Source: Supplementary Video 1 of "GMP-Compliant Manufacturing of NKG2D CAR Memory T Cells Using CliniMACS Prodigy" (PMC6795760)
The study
The authors take CD45RA-negative memory T cells from healthy human donors, transduce them with a lentiviral vector encoding an NKG2D-4-1BB-CD3ζ chimeric antigen receptor (CAR), expand them in an automated closed device, and test the products for quality, safety and function.

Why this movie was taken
It accompanies the tests of effector function, in which the manufactured T cells are put with tumour cells carrying NKG2D ligands. Here the targets are Jurkat cells (a human T-cell acute leukaemia line), labelled green with CFSE; the NKG2D CAR T cells are labelled orange with CMTMR (may look red on screen). Both are cell dyes, not death reporters. Single panel, colour over a grey image that looks like transmitted light. The printed clock runs from 00:00 to 03:35 hours (44 frames, so about 5 min apart if evenly spaced). Scale bar 50 µm. The effector-to-target ratio, donor batch and microscope for this movie are not stated.

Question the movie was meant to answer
How do the CAR T cells and the Jurkat cells behave when kept together, and does the state of either change over time?

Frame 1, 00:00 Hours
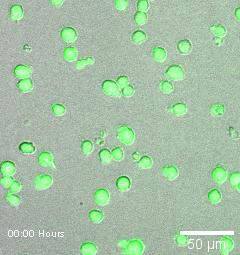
Two human T-lineage populations are being put together: Jurkat leukaemia cells as targets and memory T cells carrying the NKG2D CAR as effectors. The receptor's NKG2D portion recognises stress ligands (MICA, MICB and the ULBPs) that many tumour cells display. In other work, such binding triggers CD3ζ and 4-1BB signalling, so the T cell stops crawling, builds a synapse and delivers perforin and granzymes, which can kill the target within minutes to hours. The experiment asks whether that sequence of search, contact and damage occurs here.

At time zero the Jurkat population looks largely intact and unengaged. Nearly every cell is filled with CFSE, which is bound to its internal proteins, and most are round with smooth edges, roughly 12–17 µm across, as expected for non-adherent leukaemia cells. Singles, pairs and small clusters are present; the pairs could be recent divisions or simple contact. A few cells carry protrusions or blebs, and some small, granular, weakly labelled bodies are probably dying cells or fragments, so there is background damage before any visible attack. No CMTMR-labelled T cell is distinguishable, so the effectors may not yet have settled or migrated into this field.

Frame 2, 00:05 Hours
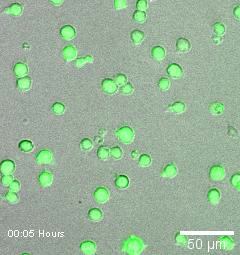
The Jurkat cells are reshaping their surfaces without any visible attack, as expected of living lymphoid cells with an active actin-myosin cortex. Within five minutes, a round cell near the upper left edge has pushed out a tapered tail. Below it, a cell that carried a thin spike has withdrawn it and become broad and dome-shaped, and its elongated neighbour has rounded up. The large cell at the bottom now has a ragged, spiky margin, probably from ruffling or filopodia, though early blebbing can't be excluded from one frame.

Because these protrusions form and retract while the cells keep their CFSE, they look more like motility or probing than injury. That corrects my earlier grouping of all protrusions with background damage; the granular, weakly labelled bodies still fit dying cells. The pairs and clusters mostly hold together, with no clear division. No CMTMR-labelled T cell is distinguishable yet, so none of this can be attributed to CAR engagement.

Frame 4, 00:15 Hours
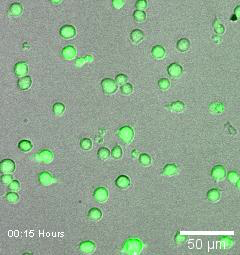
The Jurkat cells keep remodelling their cortex, and protrusions come and go within minutes, supporting active shape change over injury. The upper-left cell had withdrawn its tail and rounded up by 00:10. The dome-shaped cell at lower left pushed out a blunt lobe, while its neighbour below extended a tail the opposite way. The large central cell's point swung from its side to its underside and back. With no shared direction and little net travel, this is probably local actin protrusion and myosin contraction on a surface offering little grip, rather than migration toward a cue.

A faint body at the right edge, about 9 µm across, grew a thin process and then elongated. My earlier assignment of all such bodies to dying cells was therefore too broad: this one could be a live, poorly labelled cell, though a deforming remnant remains possible. Below it, a labelled cell already in view at time zero has shifted closer to a large Jurkat neighbour. The only new object is a small, opaque body that settled at the upper right edge by 00:10 and has not moved since; it could be debris or a dead cell. No CMTMR signal is distinguishable, so nothing here can be called CAR T-cell engagement, and the intact targets still retain CFSE.

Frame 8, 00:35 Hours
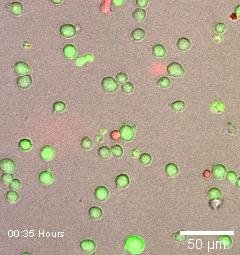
The CAR T cells are now reaching the Jurkat layer, probably by settling from the medium above. At 00:30 an elongated cell with weak CMTMR signal appears beside a Jurkat cell at the top edge, and a refractile body lies against the large Jurkat cell at right. By 00:35 a round, roughly 9 µm CMTMR-labelled cell touches the large central Jurkat cell, and a smaller one sits beside the large right-hand cell. Diffuse CMTMR patches fit T cells still above focus or moving, so these first contacts could be chance landings rather than CAR-guided searching. No synapse can be inferred yet. The opaque body that settled at the upper right edge by 00:10 shows CMTMR only now, as the display shifts in tone, so the earlier lack of CMTMR was not by itself proof that no labelled material had arrived.

The Jurkat cells show no clear injury at these contacts. Their CFSE has dimmed gradually since about 00:15, in touched and untouched cells alike, and barely changes relative to the background between 00:30 and 00:35; bleaching or general dye loss fits better than leakage from attacked cells. Most tails had shortened or retracted before T cells appeared, and the bottom cell's ragged margin became smooth, which argues against early blebbing there.

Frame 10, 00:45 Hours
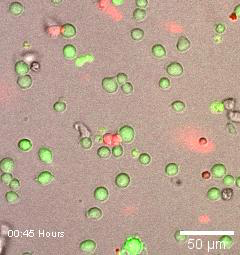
The CAR T cells are making short, changeable contacts while more of them reach the Jurkat layer. The round CMTMR-labelled cell on the large central Jurkat cell is gone at 00:40; by 00:45 two labelled cells sit there, also close to the Jurkat pair below. One may be the same cell returning, so that first contact was either brief or loosely held. Another T cell now presses against an upper-left Jurkat cell. Elongated bodies without clear CMTMR, one with a hooked tail, look like polarised, motile lymphocytes, while blurred CMTMR patches lie where no outline is seen. These are probably T cells moving or drifting between the two exposures, so lack of dye doesn't exclude a T cell. Two small round CMTMR cells sit at right; the one beside the large Jurkat cell has barely moved and could be resting, arrested or dying.

The large bottom Jurkat cell, smooth at 00:40, is now ringed with blebs. The CMTMR body at its edge is opaque and only about 5 µm across, smaller than the T cells elsewhere, so it may be a fragment or dead cell rather than an attacker. CAR-triggered injury is possible, but the cell's raggedness before T cells appeared keeps spontaneous blebbing open. Other touched targets keep CFSE and smooth outlines.

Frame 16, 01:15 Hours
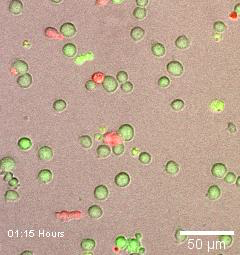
Some CAR T cells have moved from brief touches to contacts lasting half an hour, while others come and go. The central CMTMR-labelled cells stay packed against the large Jurkat cell and the pair below from 00:45 to 01:15, as arrest signalling would produce, though ordinary adhesion could too. The upper-left T cell stretches into a tapered shape but remains beside its target, and another shifts from over a left-hand Jurkat cell to its outer side, so contact doesn't require immobility. These partners remain round. Both small round T cells at right are lost, by 00:50 and 01:05.

New effectors keep appearing. At 01:10 a CMTMR-labelled cell sits on the trio above the central group, and a hooked, unlabelled body touches a lone left-hand Jurkat cell, then is gone at 01:15. By 01:15 a strongly elongated T cell, about 25 µm long, lies beside a lower Jurkat cell, the clearest polarised, crawling shape so far.

The bottom Jurkat cell's blebs enlarge into CFSE-filled lobes, as in apoptotic fragmentation. Two small Jurkat cells at the left edge also shrink and bleb, one by 00:50 and the other by 01:10, with no T cell touching them, so spontaneous death or an unseen hit is possible. CFSE in intact cells has fallen to roughly 55–60% of its 00:15 level with or without T-cell contact, so dimming doesn't report attack.

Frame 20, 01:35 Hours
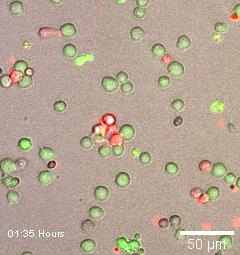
Many more effectors are now reaching the Jurkat layer, some beside targets that already held T cells and others beside targets that had none. Arrival is abrupt at 01:35: CMTMR-labelled cells appear beside several right-hand targets, among the central group and at the left-hand pair, while blurred CMTMR patches fit others still settling or drifting. Small, dark-rimmed cells without clear dye arrive with them and could be T cells displaced between exposures. Such synchrony favours sedimentation or fluid movement over chemotaxis. Crawling may also contribute: a T cell about 5 µm from a lone left-hand Jurkat cell at 01:25, without visible contact, is probably the one about 34 µm away at 01:30, roughly 7 µm/min.

Contact stability still varies. The T cell and small Jurkat cell left of the upper central trio both vanish by 01:20, and the elongated T cell is gone by 01:25, while the left-hand pair gains a second, brighter CMTMR cell from 01:20. The upper-left T cell keeps its tip on its target, now about 50 minutes after first contact. That target stays smooth, so prolonged contact hasn't yet meant visible killing.

The bottom Jurkat cell breaks up further. The left-edge pair remains shrunken and dark-rimmed; its blebs look smoother, but compact bodies that don't regain their size fit apoptosis rather than recovery.

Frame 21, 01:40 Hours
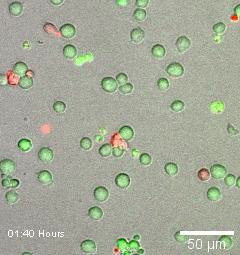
Many of the cells that arrived at 01:35 fail to hold on, while the T cells with older contacts stay, so attachment now sorts the population, though not strictly by age. The T cells between the upper-right Jurkat cells and beside the lower-right target are gone, as are the refractile cells above the central group and several dark-rimmed, unlabelled cells. Their loss within five minutes fits drift or fluid movement better than crawling. Yet a small, round CMTMR cell that landed at 01:35 keeps its place in the junction of the left-hand pair, and another stays near a right-hand target, so a few newcomers do settle. CMTMR looks weaker overall because the display changes tone again, so the losses are judged from cell outlines as well.

The central T cells remain wedged among three Jurkat cells, now irregular and partly overlapping one of the pair, with a paler CMTMR-bearing lobe reaching toward the space beneath the largest target. Integrin adhesion with or without CAR signalling could produce this. The upper-left T cell shortens its body but keeps its tip on its target, and the left-hand one becomes angular without detaching. All these partners still look round and CFSE-filled, so retention has not yet become visible killing, and no synapse is resolved.

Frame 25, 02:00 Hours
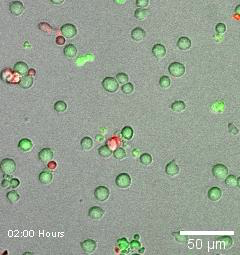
A CAR T-cell contact is now followed by target damage, the strongest candidate for killing so far. The large central Jurkat cell has been held by CMTMR-labelled cells since about 00:45, and at 01:45–01:50 a second, paler CMTMR-bearing cell is also rounded against its underside. The target is still rounded at 01:50 with small blebs starting; by 01:55 it is ragged and beaded, and by 02:00 it is a smaller, darker-rimmed body with pale vesicles beside it. Collapse about 70 minutes after contact is plausible for a CAR T cell: in other work, CD19 CAR T cells spent about 94 minutes on average conjugated to leukaemia cells (PMC10837176). Rapid shrinkage and blebbing fit granzyme-driven caspase activation and cortical contraction, and retained CFSE argues against immediate bulk lysis; spontaneous apoptosis remains possible. The paler cell is lost from view at 01:55, and by 02:00 a pale CMTMR-bearing body lies above the two lower Jurkat cells, which are still smooth, so an effector may be turning to new targets.

Elsewhere, two round CMTMR cells land between the upper-left pair by 01:45. One still touches the lower member at 01:55 but has pulled away from it by 02:00, leaving that cell smooth for now. Another round T cell settles between two lower-left Jurkat cells. The long-attached upper-left T cell stretches to a thin neck while its target stays smooth.

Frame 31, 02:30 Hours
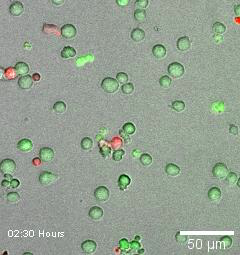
Damage now spreads from the first central target to its neighbours, as staggered or serial killing would produce. A pale CMTMR-bearing body lies over the two lower Jurkat cells from 02:05, and by 02:15 it is a separate rounded body on the left one, while the brighter T cell stays wedged above, so two effectors are probably present. The right-hand target is already smaller and dark-rimmed at 02:15 and lobed by 02:20; the left one turns ragged at 02:20–02:25. By 02:30 the pale body lies over the edge of the granular left target. Sequential hits by one T cell, hits by both, or earlier hits taking different times to act would all fit.

A briefly touched target also dies. The lower member of the upper-left pair, contacted by round T cells at 01:45–01:55, shrinks and blebs by 02:05, after the last one had moved off it. A delayed lethal hit would fit this order, although spontaneous death can't be excluded. That T cell stays beside the upper-left T cell until 02:20 and is gone by 02:25.

Another Jurkat cell, below the central group, condenses and blebs from about 02:15 with no T cell seen to touch it. Its CFSE brightens by almost half as it shrinks, as expected when dye-bound protein is concentrated rather than leaked.

Contact alone still doesn't predict death: the upper-left target stays smooth, and the left-hand T cell slides from between two intact targets to the upper one's outer side.

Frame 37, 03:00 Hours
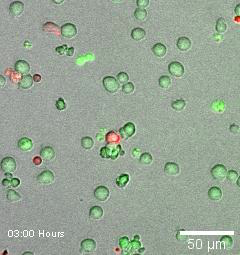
Death is now extending to a Jurkat cell with no T cell attached, while the earlier victims move from blebbing to fragmentation. The lone left-hand cell, away from the central group, is still round at 02:45, then shrinks and turns ragged by 02:50 and is compact and dark-rimmed by 02:55. That abrupt collapse with CFSE kept fits apoptosis. The only earlier encounters seen were a hooked, unlabelled body touching it at 01:10 and a T cell passing within about 5 µm at 01:25. A hit delayed by more than an hour and a half is possible, but spontaneous death fits equally well.

The two lower central targets break into CFSE-filled lobes, as does the lower member of the upper-left pair. Beside the brighter central T cell, which shifts several micrometres toward the first damaged target, the paler CMTMR-bearing body moves off the left fragments and at 02:45–02:50 is a separate round body about 11 µm across, its centre roughly 13 µm away. By 02:55 it lies against the T cell and then merges with it in outline. A second effector that worked over the lower targets and returned is the likeliest reading, although a dying cell carrying transferred dye remains possible.

The upper-left T cell rounds up and swings around its smooth target without letting go. The left-hand one slides back between its intact partners, irregular and granular, from spreading or its own damage.

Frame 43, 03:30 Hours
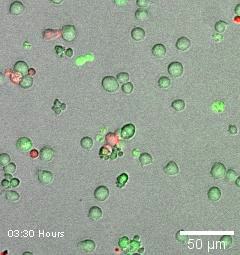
Apoptotic breakup and apparent Jurkat growth now run side by side. The lone left-hand cell, compact at 03:00, becomes lobed by 03:05–03:10 and is a cluster of roughly four CFSE-bearing bodies by 03:15. That is about 25 minutes after its collapse, consistent with caspase-driven actomyosin contraction, with no T cell attached. In other work, Jurkat cells likewise bleb and then disassemble into apoptotic bodies (PMC6288192).

At the left edge, a round Jurkat cell about 15 µm across changes shape by 03:05 and is replaced by two smaller cells centred on its former position. This is probably cytokinesis, though a neighbour entering from outside remains possible.

The central CMTMR-labelled group is still active beside its dying targets. It changes between one rounded outline and two overlapping lobes, clearest at 03:20, then by 03:25–03:30 paler CMTMR-bearing material extends over the lower-left fragments. The paler effector returning to them would explain this, as would a process of the brighter T cell. A pale, weakly CFSE-labelled body swells beside the lower-right fragments at 03:10–03:15, probably a late membrane bleb. The first damaged target looks rounder and larger, perhaps swelling late in death.

The upper-left T cell lengthens and shortens, yet its target shows no blebbing after about 2 h 45 min. The small round CMTMR cell that has kept to the left-hand pair since 01:35 slides back into their junction, also without visible injury.

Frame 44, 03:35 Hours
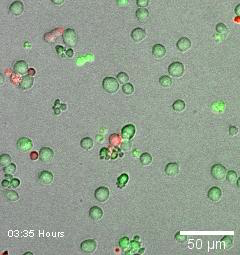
The central CAR T cell is still motile and attached after its neighbours have died. In five minutes it rounds up and shifts about 3 µm toward the first damaged target, while the paler CMTMR-bearing material changes shape over the fragments below, leaving strands between them and the T cell. A retracting process would look like this, but so would the paler, separate body seen at 02:45–02:50 spreading among the fragments, so the number of effectors stays unsettled. The first target becomes teardrop-shaped beside the pale, weakly CFSE-labelled body that appeared by 03:10–03:15. It may be a late membrane bleb, from this target or from the lower-right fragments.

The upper-left target elongates to an oval as its T cell swings but keeps its tip attached. Pulling by the T cell or the target's own contraction could explain this, and its CFSE-filled body without blebs still shows no death. The lone left-hand fragments hold their form.

By the end, most Jurkat cells look intact. The central sequence is the best case for CAR-driven killing, but without a death reporter or control T cells, background apoptosis can't be subtracted.

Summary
NKG2D CAR T cells search for tumour cells displaying stress ligands; in other work, engagement triggers granule delivery and target apoptosis, and Jurkat cells constitutively express MICA/B, ULBP1 and ULBP2 (PMC3045385). Here the Jurkat cells began mostly round and CFSE-filled, remodelling their surfaces before any T cell was visible. CMTMR-labelled T cells reached them from about 00:30, probably mainly by settling, and many left again, including most of the abrupt 01:35 influx. Some stayed. The central T cells held three Jurkat cells from about 00:45, joined at 01:45 by a distinct paler one: the largest target shrank and blebbed at 01:55–02:00, and the two below followed at 02:15–02:25 while a pale CMTMR-bearing body lay over them, then fragmented. That order fits serial or staggered killing. A fourth, the lower member of the upper-left pair, was touched by round T cells at 01:45–01:55 and blebbed by 02:05. Other Jurkat cells died without convincing T-cell contact: the bottom cell from 00:45, two small left-edge cells from 00:50–01:10, one below the central group near 02:15 and a lone one at 02:50. In all, about nine of some 45 Jurkat cells broke down; most stayed intact, and one probably divided near 03:05.

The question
The movie answers this partly. It clearly shows that both populations change: T cells land, deform, shift or hold on, while a minority of Jurkat cells pass from smooth and round to shrunken, blebbed and fragmented. Comparing 01:35, 02:30 and 03:35 shows this best in the central group, where lasting contact preceded three deaths by over an hour. It doesn't establish that the CAR caused them. About half of the deaths lacked a convincing T-cell contact, and the upper-left target survived contact from about 00:45 to 03:35. Without a death reporter, Jurkat cells alone or untransduced T cells, neither killing rate nor CAR dependence can be measured.

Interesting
First, contact had opposite outcomes. The upper-left target survived 2 h 50 min of attachment, and two other pairs carried T cells for nearly two hours or longer, while the central three died and a neighbour died after perhaps ten minutes of contact. Some attached T cells may lack the CAR, since CMTMR marks any dyed T cell, and the small round ones may be resting or dying; some targets may carry little ligand or resist lysis. Imaging CAR, MICA/B and ULBPs with calcium or CD107a would test this.

Second, some Jurkat cells died without visible attachment. Delayed hits, soluble death ligands and spontaneous apoptosis are all possible; I can't rank them confidently. Moving T cells can appear without dye or outline, so five-minute sampling may also miss contacts. Jurkat-only and untransduced controls, transwells, faster imaging, and FasL or TRAIL blockade would separate these.

Third, dying cells kept CFSE while fragmenting, and one brightened as it condensed, although CFSE in intact cells faded by about half whether or not a T cell touched them. This probably reflects apoptosis, with moderate confidence; late swelling of the first central target is tentative. A caspase-3 reporter, annexin V and a membrane-impermeant DNA dye, with perforin or caspase inhibition, would define the route and sequence.

